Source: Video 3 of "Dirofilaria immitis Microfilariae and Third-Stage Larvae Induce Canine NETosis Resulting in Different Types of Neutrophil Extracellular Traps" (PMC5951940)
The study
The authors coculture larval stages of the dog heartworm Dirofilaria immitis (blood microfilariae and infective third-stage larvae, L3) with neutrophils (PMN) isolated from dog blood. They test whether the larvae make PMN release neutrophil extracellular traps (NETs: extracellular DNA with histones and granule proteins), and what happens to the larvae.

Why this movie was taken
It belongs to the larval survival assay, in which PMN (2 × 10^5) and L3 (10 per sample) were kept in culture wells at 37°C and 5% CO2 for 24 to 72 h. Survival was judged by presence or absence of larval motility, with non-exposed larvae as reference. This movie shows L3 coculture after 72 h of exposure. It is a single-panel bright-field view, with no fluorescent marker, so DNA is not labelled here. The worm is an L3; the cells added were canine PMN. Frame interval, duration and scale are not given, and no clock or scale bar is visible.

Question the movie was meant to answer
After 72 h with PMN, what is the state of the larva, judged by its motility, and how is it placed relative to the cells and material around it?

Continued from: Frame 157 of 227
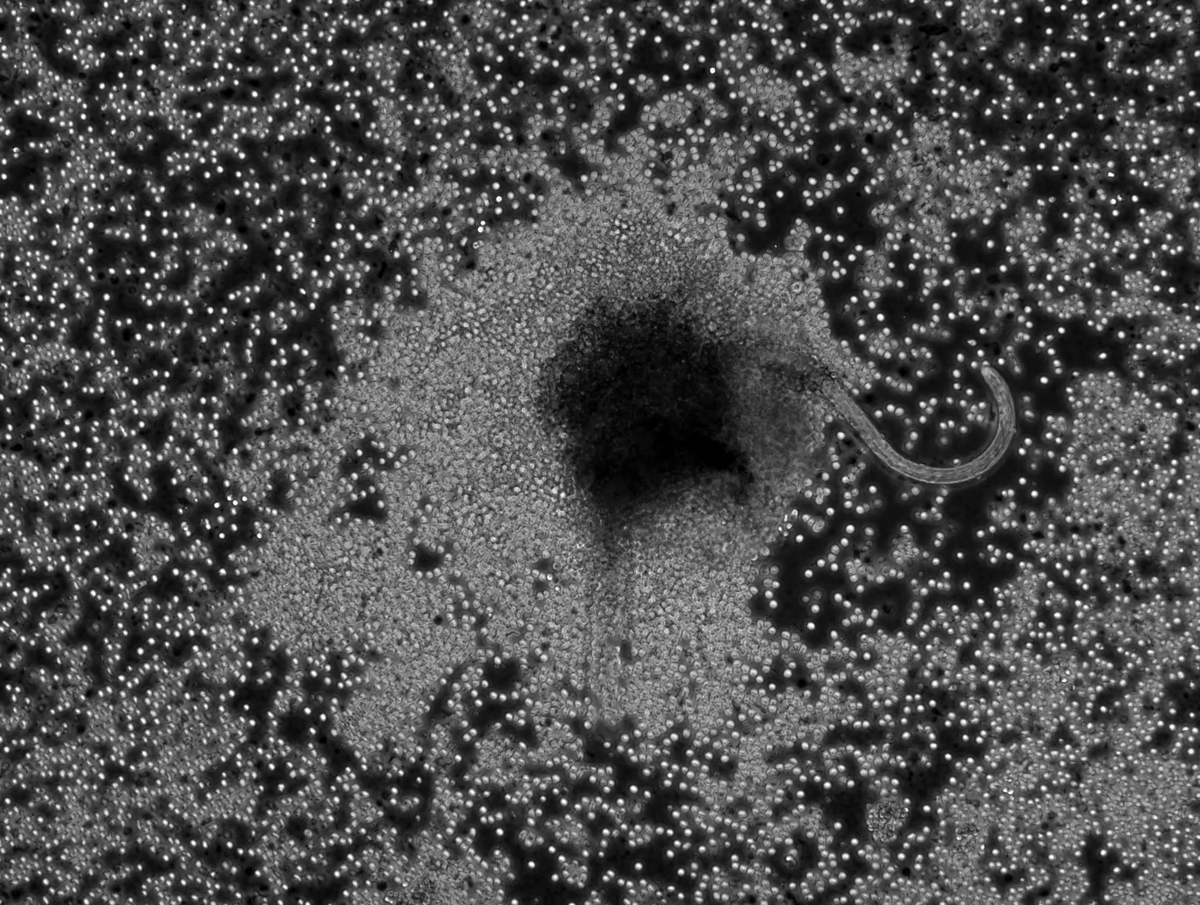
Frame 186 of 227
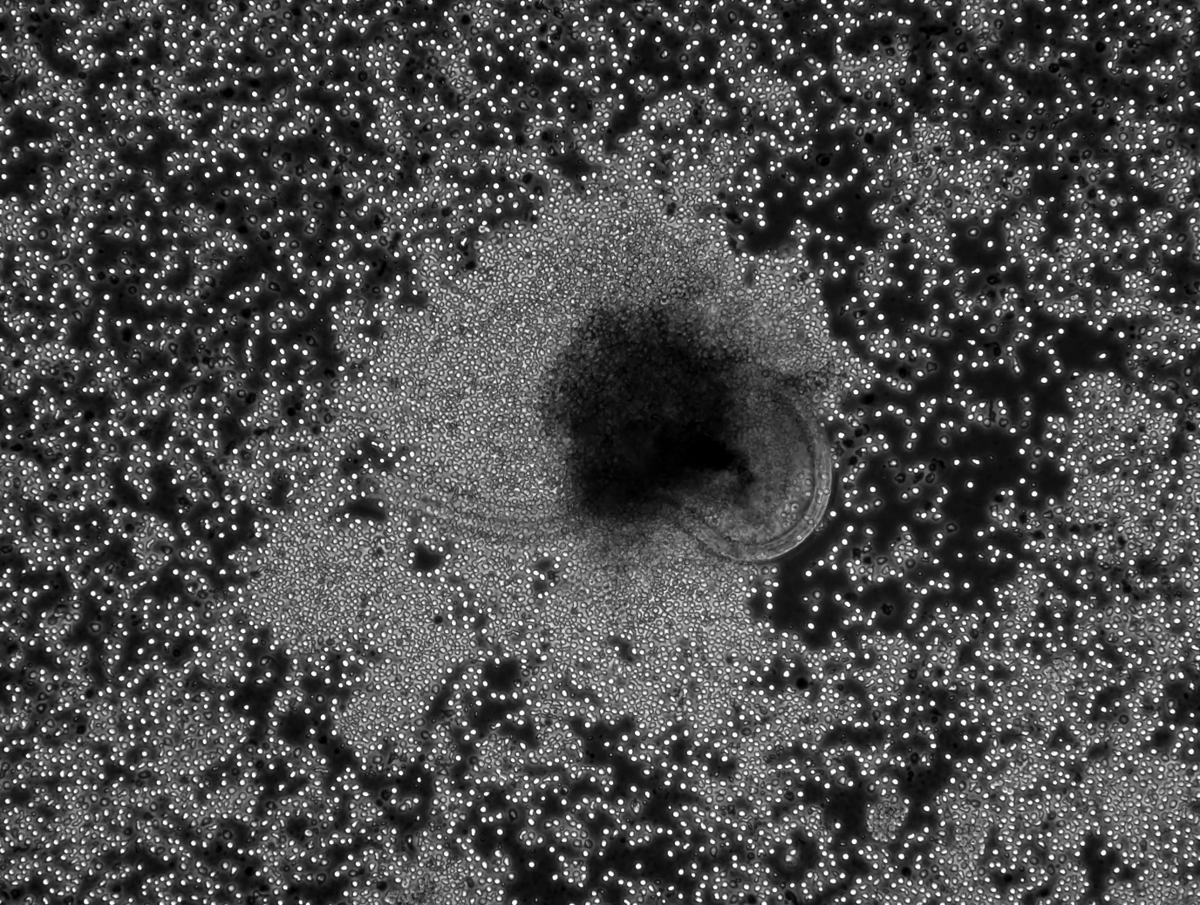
The larva completes the stroke it had begun, carrying its free part from the cell-poor patch right around the aggregate's edge. The base swings first and fast, dragging the hook with it. The counter-curve beside the clump then deepens and spreads outward as the hook unwinds, until a single C wraps the mass and the tip disappears against the core's lower margin. Muscle on the side facing the aggregate has probably shortened progressively from the anchor toward the tip, so after 72 h the larva still repeats large, coordinated strokes.

The strand beyond the core first swings a little farther toward the approaching free part, so the two tips come near each other. Once the free base has swung, the strand reverses and turns through about a right angle in the same rotational sense. The core's lower margin first follows it and later loses its drawn-out edge, so the soft mass yields and recovers. A delayed wave along one trapped larva fits, but two larvae remain possible.

The entry material and settled neutrophils stay put as the body passes over them. The shorter visible length is probably the tip hidden by the mass, not withdrawal; the larva remains held.

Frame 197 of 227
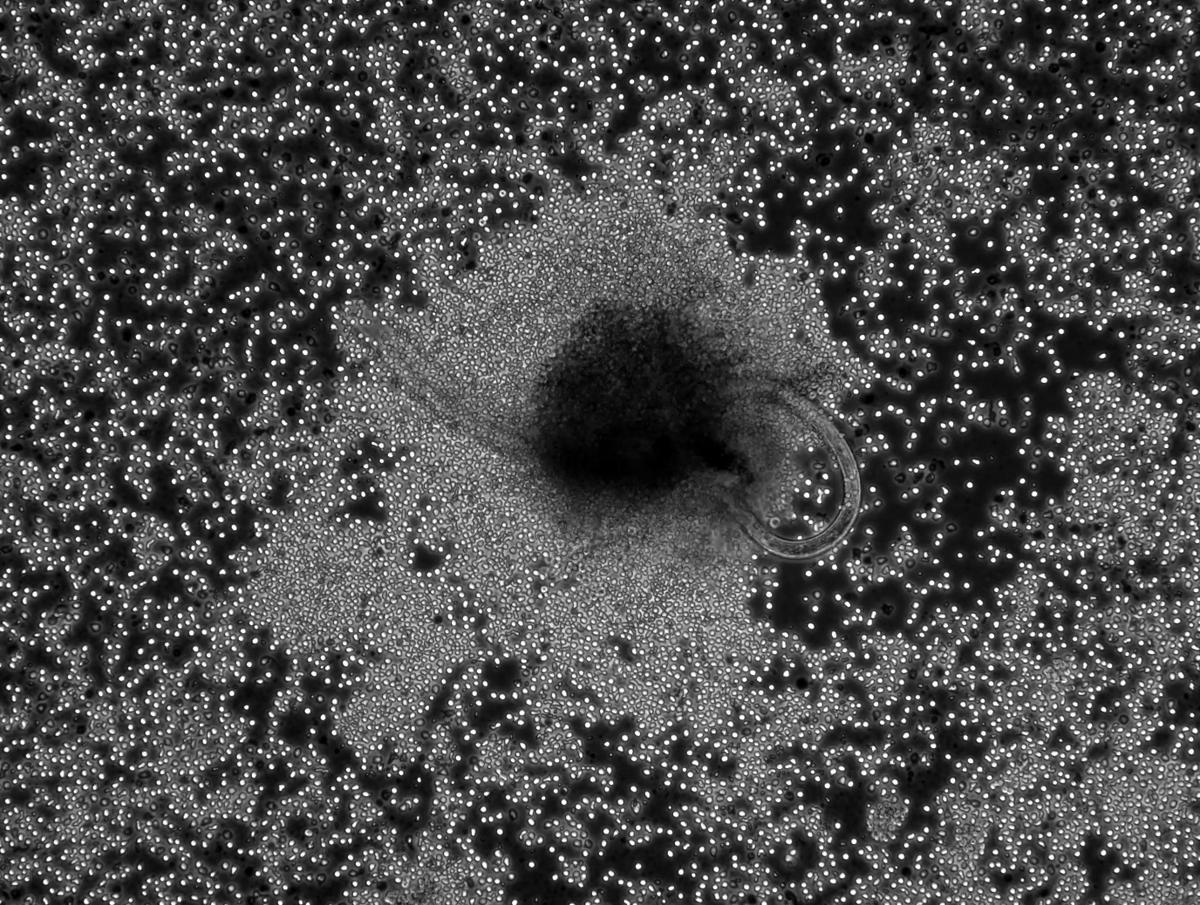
The larva is relaxing slightly from its wrap around the aggregate at one end while its trapped region keeps turning. The free part hardly moves at first, then its C shifts outward by about one body width and rounds into a tighter loop near the tip. Muscle on the inner side is therefore probably still shortened, with the displacement coming from the base or hidden middle. Settled neutrophils inside the loop come into view, undisturbed, as the body moves off them and the hazy skirt of loose cells above them draws back.

The strand beyond the core does more: it straightens, then sweeps quickly past its midline in the rotational sense of its last swing. The core's lower margin draws up with it, the mass becomes rounder and denser below, and its dark centre shifts about half a body width toward the strand. So the hidden body probably drags surrounding cells. This large swing beside a nearly held C fits a wave lag along one larva, but two remain possible.

The tip still ends beside the mass, and the entry point barely shifts. The larva stays motile but not freed.

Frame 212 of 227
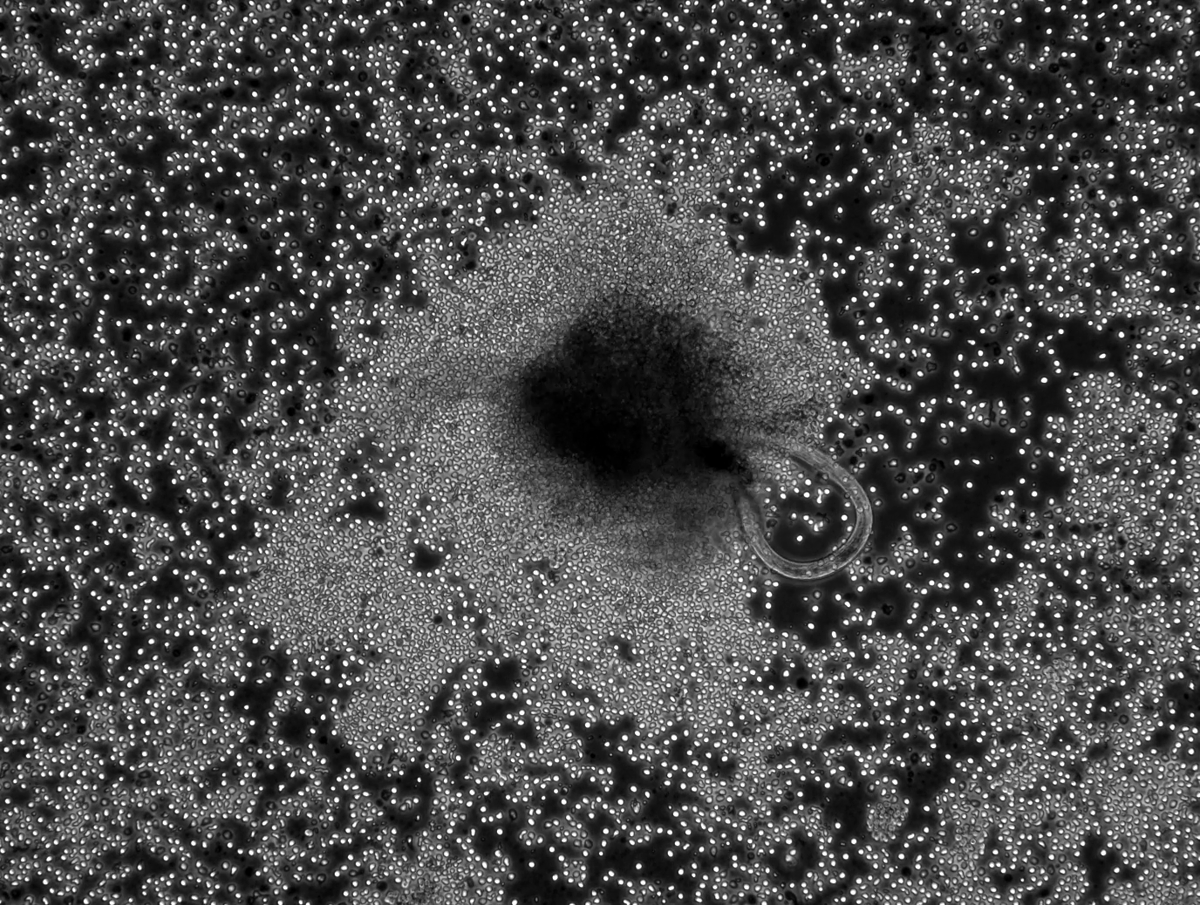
The larva tightens its C into an almost closed loop, then opens it a little, and in doing so drags part of the aggregate with it. The base turns first, swinging two to three body widths away from the upper edge of the mass, while the tip curls in until both arms converge on the dark clump at the core's lower edge. Muscle along the inner side of the curve probably stays shortened while the base re-angles; the loop then shifts slightly outward and rounds.

The clustered cells at the entry, which had barely moved under earlier strokes, are now pulled more than a body width after the base, uncovering settled neutrophils that have not moved. So this material lies above the bottom layer and is at least partly tied to the larva or the core.

The strand beyond the core turns its tip back as the loop closes, while its root keeps rising along the core. The core's margin bulges up on that side and retracts below, and its dark centre moves farther toward the strand. Opposed bending of two ends of one larva fits, but two are not excluded. The entry point itself can shift, yet no clear length comes free.

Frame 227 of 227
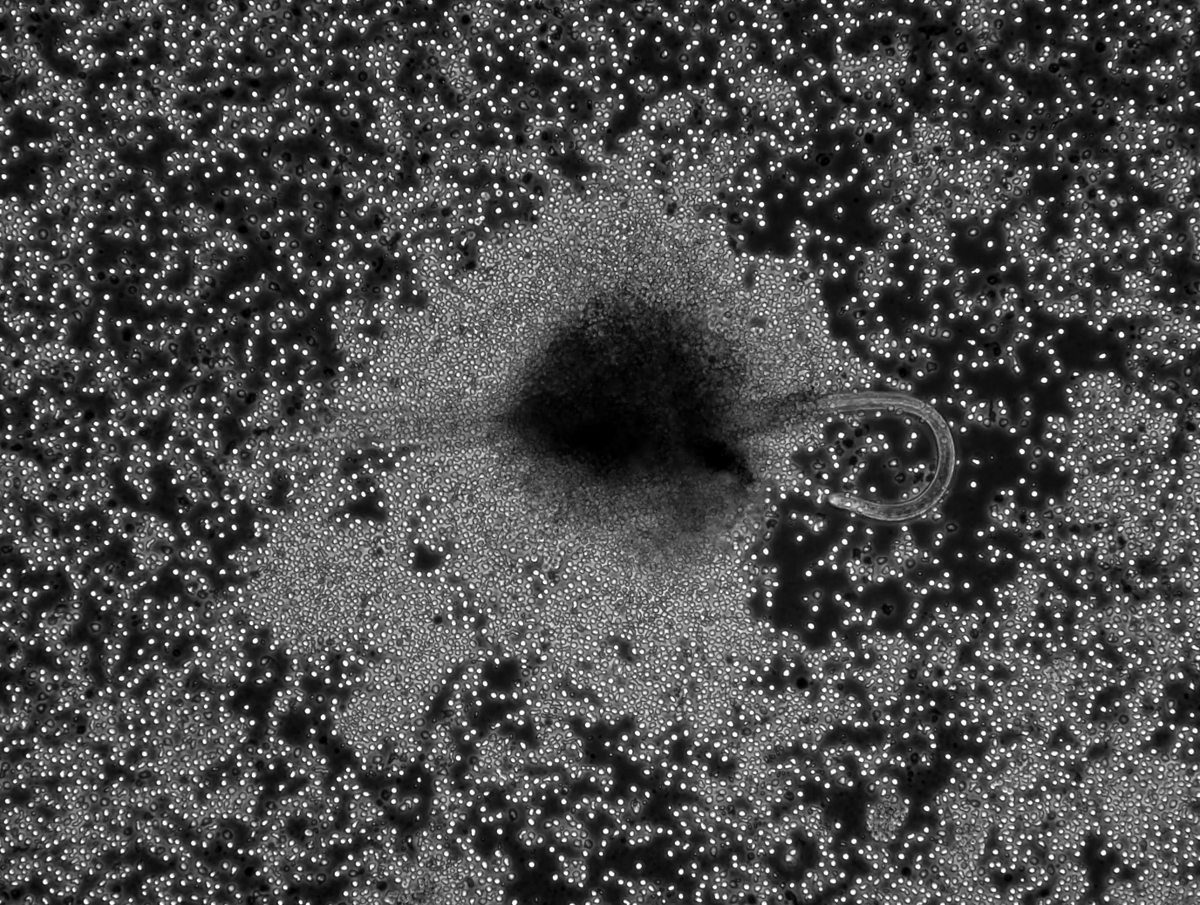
The larva ends the movie by unrolling its loop outward, so it is still motile after 72 h with the neutrophils. The base swings back to the clustered material and straightens, pushing the curve about four body widths away from the mass; the movement is steady, then slows. Muscle near the entry has probably relaxed on the inner side while the outer segments stay shortened. The tip slides clear of the dark clump with its outline intact, which supports my reading that it was hidden rather than withdrawn or stuck.

The strand beyond the core swings down, returns and settles nearly in line with the entering base. The core is drawn to a point along it, so a hidden middle straightening through a yielding mass fits one larva best, though two remain possible.

The loop's outward reach comes from this change of shape: the exposed part is no longer than in earlier strokes. The clustered cells dragged at the last tightening stay where they were left, so strokes can remodel the aggregate without loosening its hold. Outlying neutrophils keep their places. The larva is therefore restrained but not immobilised; this view cannot show whether NETs hold it.

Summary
The system is a trapped but living larva. The L3's body-wall muscles bend a pressurised, cuticle-covered body, while neutrophils, too small to engulf it, sit as a settled layer and a deep aggregate around part of it. Frame interval is unknown, so times are frame numbers. The free part curves outward from the mass at frame 1, hooks by 14, and recurls by 27. It becomes an S by 56–85, then a C (114) and a hook again (143–150). A new counter-curve forms by 155, recoils briefly at 156, and the free part sweeps around the aggregate by 186, tightens into a loop (212) and unrolls by 227. Bends generally travel toward the tip, as expected if muscle on opposing sides contracts in sequence. The exposed length stays near 16–19 body widths with no net gain. A single strand beyond the core also swings, probably the same larva's other end. Clustered cells at the entry barely follow most strokes, but from about 198 to 207 they are dragged more than a body width and stay there, and the core's dark centre shifts about a body width toward the strand. Outlying neutrophils hold their positions throughout; what binds the aggregate is unlabelled.

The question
After 72 h with PMN, the larva is alive by the assay's criterion: it is vigorously motile, with repeated large, coordinated bends (compare frames 1, 85, 145, 157 and 227). It is anchored in a dense cell aggregate, probably by its middle, while its free part carries few cells and has an intact outline. The movie answers motility clearly and placement partly. The core is opaque, so the hidden connection and the number of larvae remain unproven. It shows restraint without immobilisation during this recording, but not eventual escape, survival of other larvae, or any difference from unexposed controls. It cannot show whether NETs form the grip. The study's DNA-stained movie of another L3 (Video S1) shows a DNA-rich clump on part of the worm, and NETs anchored *Haemonchus contortus* larvae without killing them (PMC4661960), so a NET grip is plausible.

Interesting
1. The grip is local and compliant: the core's cells rearrange with each stroke, and one late stroke remodels the aggregate lastingly (198–207), while the free cuticle stays nearly bare. Adhesion may need a first attachment site, or movement may shear cells off. The pattern is clear, the cause uncertain. Test: label DNA, histones and elastase, add DNase, and compare live with immobilised larvae.

2. A dark wedge at the core's edge stays fixed while cells around it move. It could be a compacted clump stuck to the well, or a shed cuticle, since *D. immitis* L3 moult in culture within a 9-day observation (PMC12133980). The fixed position is certain; its identity is a guess. Test: confocal imaging with DNA and cuticle stains, and check larval stage.

3. The two exposed parts sometimes match (114), sometimes beat at different tempos (27–56), and recoil in the same step (156). This could be two ends of one larva around a clamped middle, or two larvae sharing an elastic mass. Tip to tip through the core spans roughly 40 body widths, compatible with one slender L3 (mean 939 µm, PMC9849205), so I moderately favour one. Test: label single larvae, image in depth and track both ends.

